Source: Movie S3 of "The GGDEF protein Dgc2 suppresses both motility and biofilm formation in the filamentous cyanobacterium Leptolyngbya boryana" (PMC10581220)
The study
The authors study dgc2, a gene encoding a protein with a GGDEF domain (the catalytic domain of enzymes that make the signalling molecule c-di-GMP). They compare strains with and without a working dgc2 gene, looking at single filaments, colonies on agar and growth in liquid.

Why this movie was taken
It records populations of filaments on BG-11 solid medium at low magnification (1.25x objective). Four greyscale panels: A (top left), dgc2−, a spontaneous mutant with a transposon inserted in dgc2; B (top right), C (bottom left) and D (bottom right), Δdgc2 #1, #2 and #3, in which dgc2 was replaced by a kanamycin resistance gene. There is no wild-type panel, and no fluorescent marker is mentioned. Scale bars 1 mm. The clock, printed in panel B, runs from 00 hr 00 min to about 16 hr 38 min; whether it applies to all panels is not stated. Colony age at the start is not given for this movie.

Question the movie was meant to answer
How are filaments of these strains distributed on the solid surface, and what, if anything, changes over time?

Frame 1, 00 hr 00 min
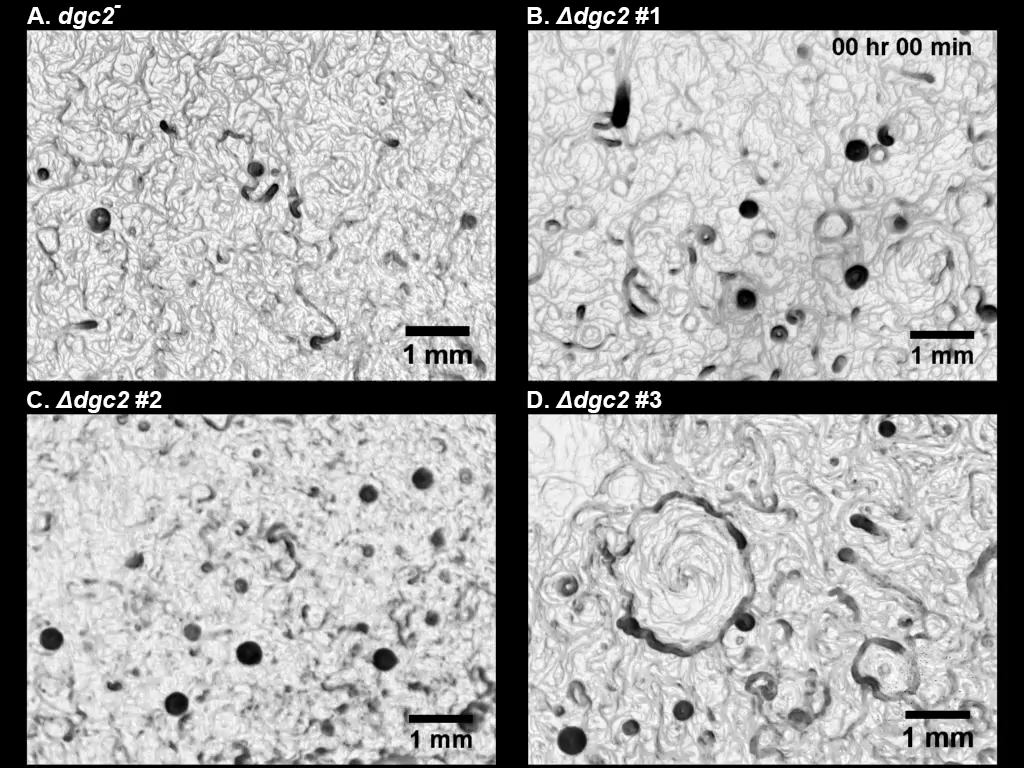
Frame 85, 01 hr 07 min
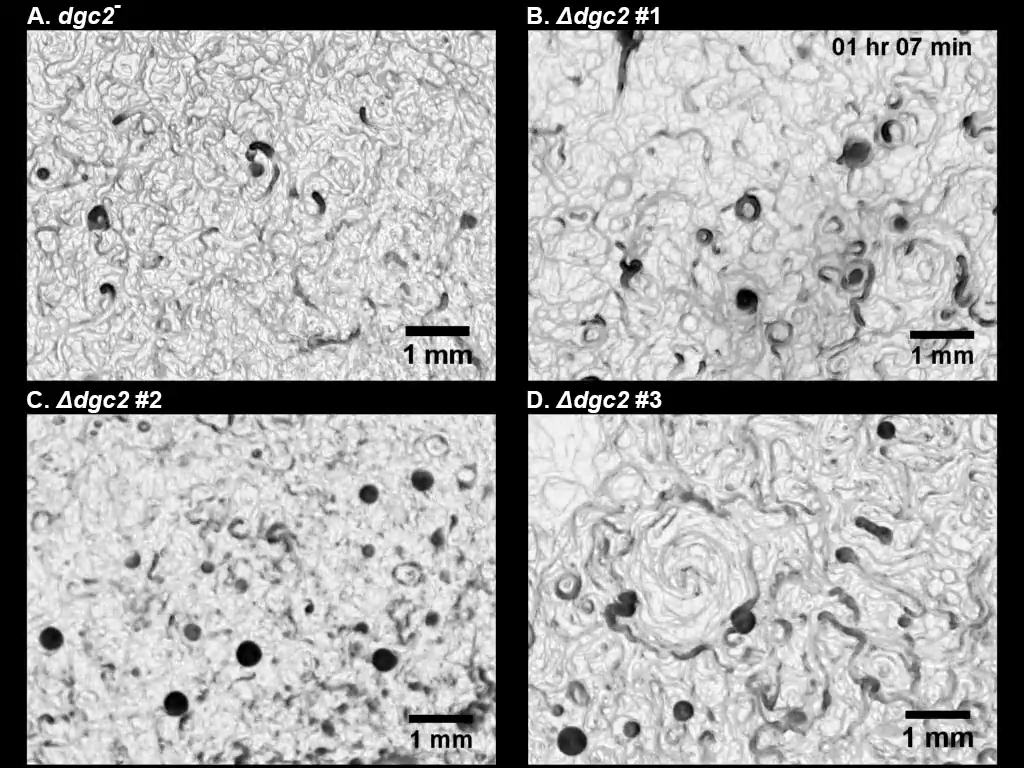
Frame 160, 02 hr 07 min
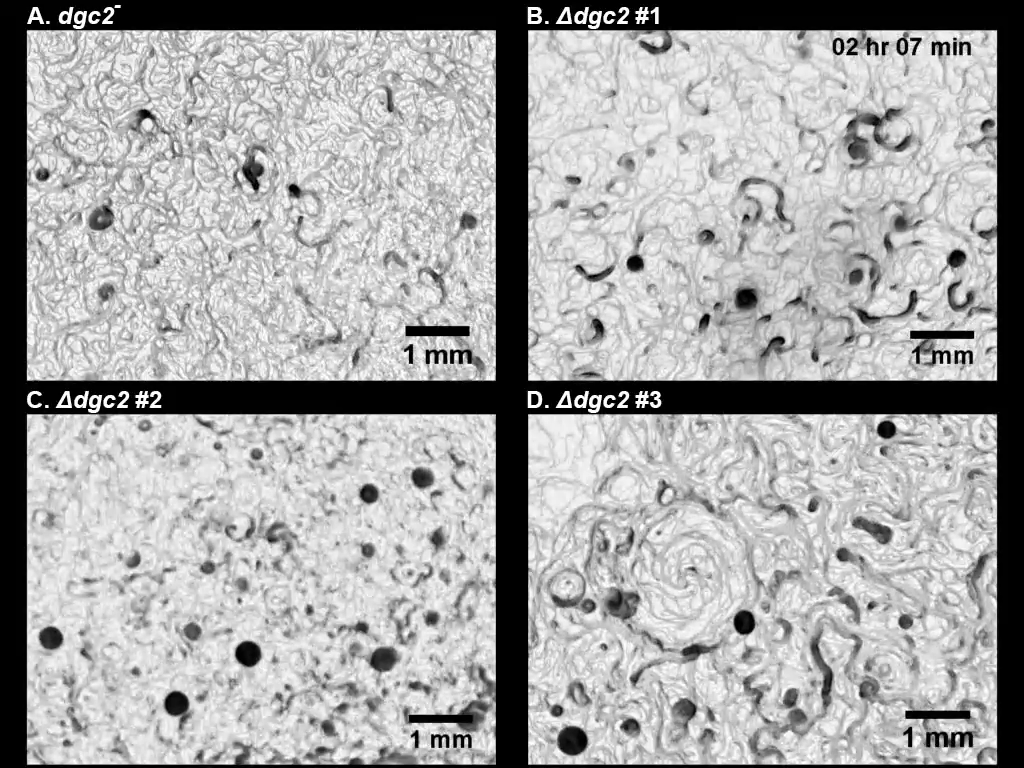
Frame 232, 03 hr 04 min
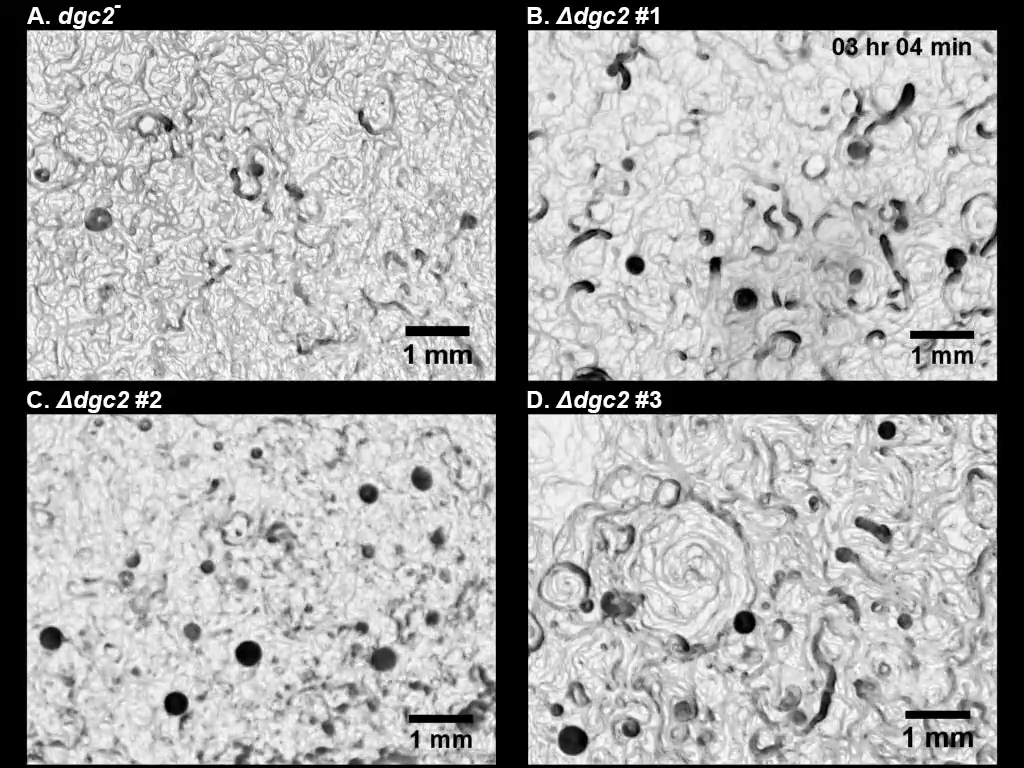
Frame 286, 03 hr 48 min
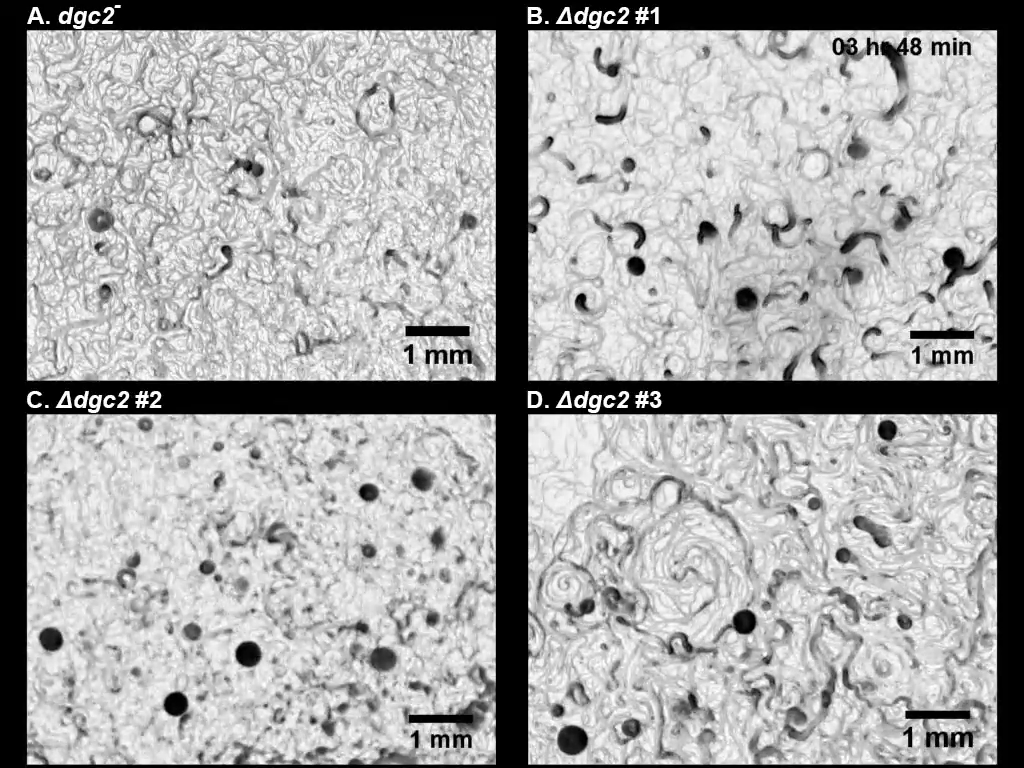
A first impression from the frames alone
Several packed bodies loosen together in the first hour, as if the populations responded to the start of recording. Seen: in Δdgc2 #1 the right disc spreads into a pale body by about frame 36 and shows ring structure by 72. A second disc hollows into a ring by 72, the upper disc softens by about 72, and the large tailed bundle withdraws. In Δdgc2 #3 the thick spiral rim breaks up over the same frames. Not every disc responds: the haloed Δdgc2 #1 disc and the large Δdgc2 #2 discs hold. Known: light or handling steps can make gliding cyanobacteria reverse or disperse. Inference: a shared trigger (lamp, temperature, drying, lid removal) may have caused many filaments to reverse at once and unpack their discs. If so, the starting pattern and the early comet-rich phase are partly a response to imaging. The notes describe these events one by one and not as a cluster in time.

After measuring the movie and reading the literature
Three clockwise discs loosen early in one colony
In one of three filmed knockout colonies of a gliding cyanobacterium, three of four large packed discs loosened within the first hour, and all three were turning clockwise, the direction the source paper already links to collapse; whether the start of filming set this off is untested.

The first reader saw packed bodies loosen together in the first hour and suspected a response to the start of recording. That cause cannot be tested on these files: there is no step in mid-recording and no acclimated plate, and any trigger would precede frame 1.

The loosening is real in one field. In Δdgc2 #1, three of four large dark discs begin to lighten in the first samples, their sites going from 5-12% of background brightness to 28-55% by one hour, while the haloed disc stays at 6%. Openings there number three in 2.8 packed-disc-hours before one hour and three in 48.2 afterwards (p=0.003, discs treated as independent). The other two knockout panels have none in that hour, in 5.8 disc-hours together. The claim is therefore about three discs in one colony.

Their direction offers an ordinary explanation. A rotation measure that gives the published sign on Movies S6 and S7 finds three of three openers turning clockwise, against eight clearly counterclockwise discs in panels C and D, none of which opened in the hour. The paper already reports that clockwise discs collapse, and its Movie S6B is one of these three. The comparison has limits. Direction is confounded with panel, since neither holder in this field has a clear direction. Later, of five threshold events with a direction window nearby, three were counterclockwise; they are slow palings, but they do not fit a strict rule.

Timing is less ordinary. The paper's Fig. S8, read by eye, has five clockwise discs of 22 at time zero and none from 300 to 600 min. One reading is that many filaments in this field had just reversed. The large bundle does back away blunt end last, and with discs and bundle masked the cluster-polarity measure is at its lowest in hour one. But the unmasked bootstrap includes zero, tracks are already seven of ten blunt end first in the second half hour, the measure climbs all through the movie, and panels A and C show no such phase. I put a shared reversal at about one in three, and imaging as its cause at one in five.

Known work gives leads only. Reversed Lyngbya filaments backtrack with the opposite turning sense, light edges reverse Oscillatoria, but in Pseudanabaena reversals are rarely seen inside dense clusters. Figs S6, S7 and S10 were not viewed as images. Independent collapse of discs that were already clockwise, or a chance choice of field, remains as likely as any trigger.

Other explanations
1. Independent collapse of CW discs with no shared trigger. For: the paper shows one CW disc and one CCW-to-CW disc collapsing. Against: three densely packed discs loosen within the same 0.25 h. 0.4.
2. Response to lamp, lid, temperature or drying. For: timing at frame 1; light-driven reversals are known in Oscillatoria. Against: 1 of 3 knockout panels; motility is reported as not phototactic to directional light, which does not exclude a response to a change in intensity. Methods passages read give no stage light, lid state or acclimation. Untested. 0.2.
3. Phase change in motility, as reported for S2. No test here. 0.15.
4. Chance choice of field and start time: one field, three discs, noticed after the fact. 0.3.
5. Focus, brightness or compression artefact. Against: neighbours hold, no step in hour 1, reorganised shapes visible. Under 0.03.
These overlap (2 and 3 are possible causes of a shared reversal) and do not sum to one.

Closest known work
Nearest: PMC10581220 (opened, source). Same: CW discs collapse, and the upper disc is its own example. Left as new: two more discs of the same field open with it in the first hour, also CW.
PMC12956854 (opened, passages; Lyngbya): filaments on agar bend right and, after reversing, backtrack with the opposite turning sense. Single filaments, no discs.
PMC8365994 (opened, passages; Pseudanabaena): discs turn CW and CCW about equally (30 discs); reversals rarely seen inside dense clusters, which speaks against a whole-disc reversal.
PMC11499643 (opened, passages; Oscillatoria lutea): light edges reverse filaments; a ring dissolves when the mask is removed. Not rotating discs.
PMC12286601, PMC4284469: abstract openings only; reversals and back-and-forth movement.

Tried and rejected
Whole-panel dark area and frame difference: no burst of motion in hour 1 of B; frame difference peaks at 2-4 h. Comet segmentation: head fraction in B 0.43-0.53 in hour 1 and 0.87-0.92 at 4-10 h, but repeats of the same object are not independent; by track, mean polarity is only -0.08, then 0.10. D polarity in hour 1: near zero at three settings, +0.4 to +0.5 at two; no claim. D rims: the large spiral is only weakly CW (-1.0 to -1.4), the small one CW in hour 1 (-3.4 to -4.5); no claim that direction broke them. Brightness steps as natural light steps: not used; small, differing between panels, perhaps display scaling.

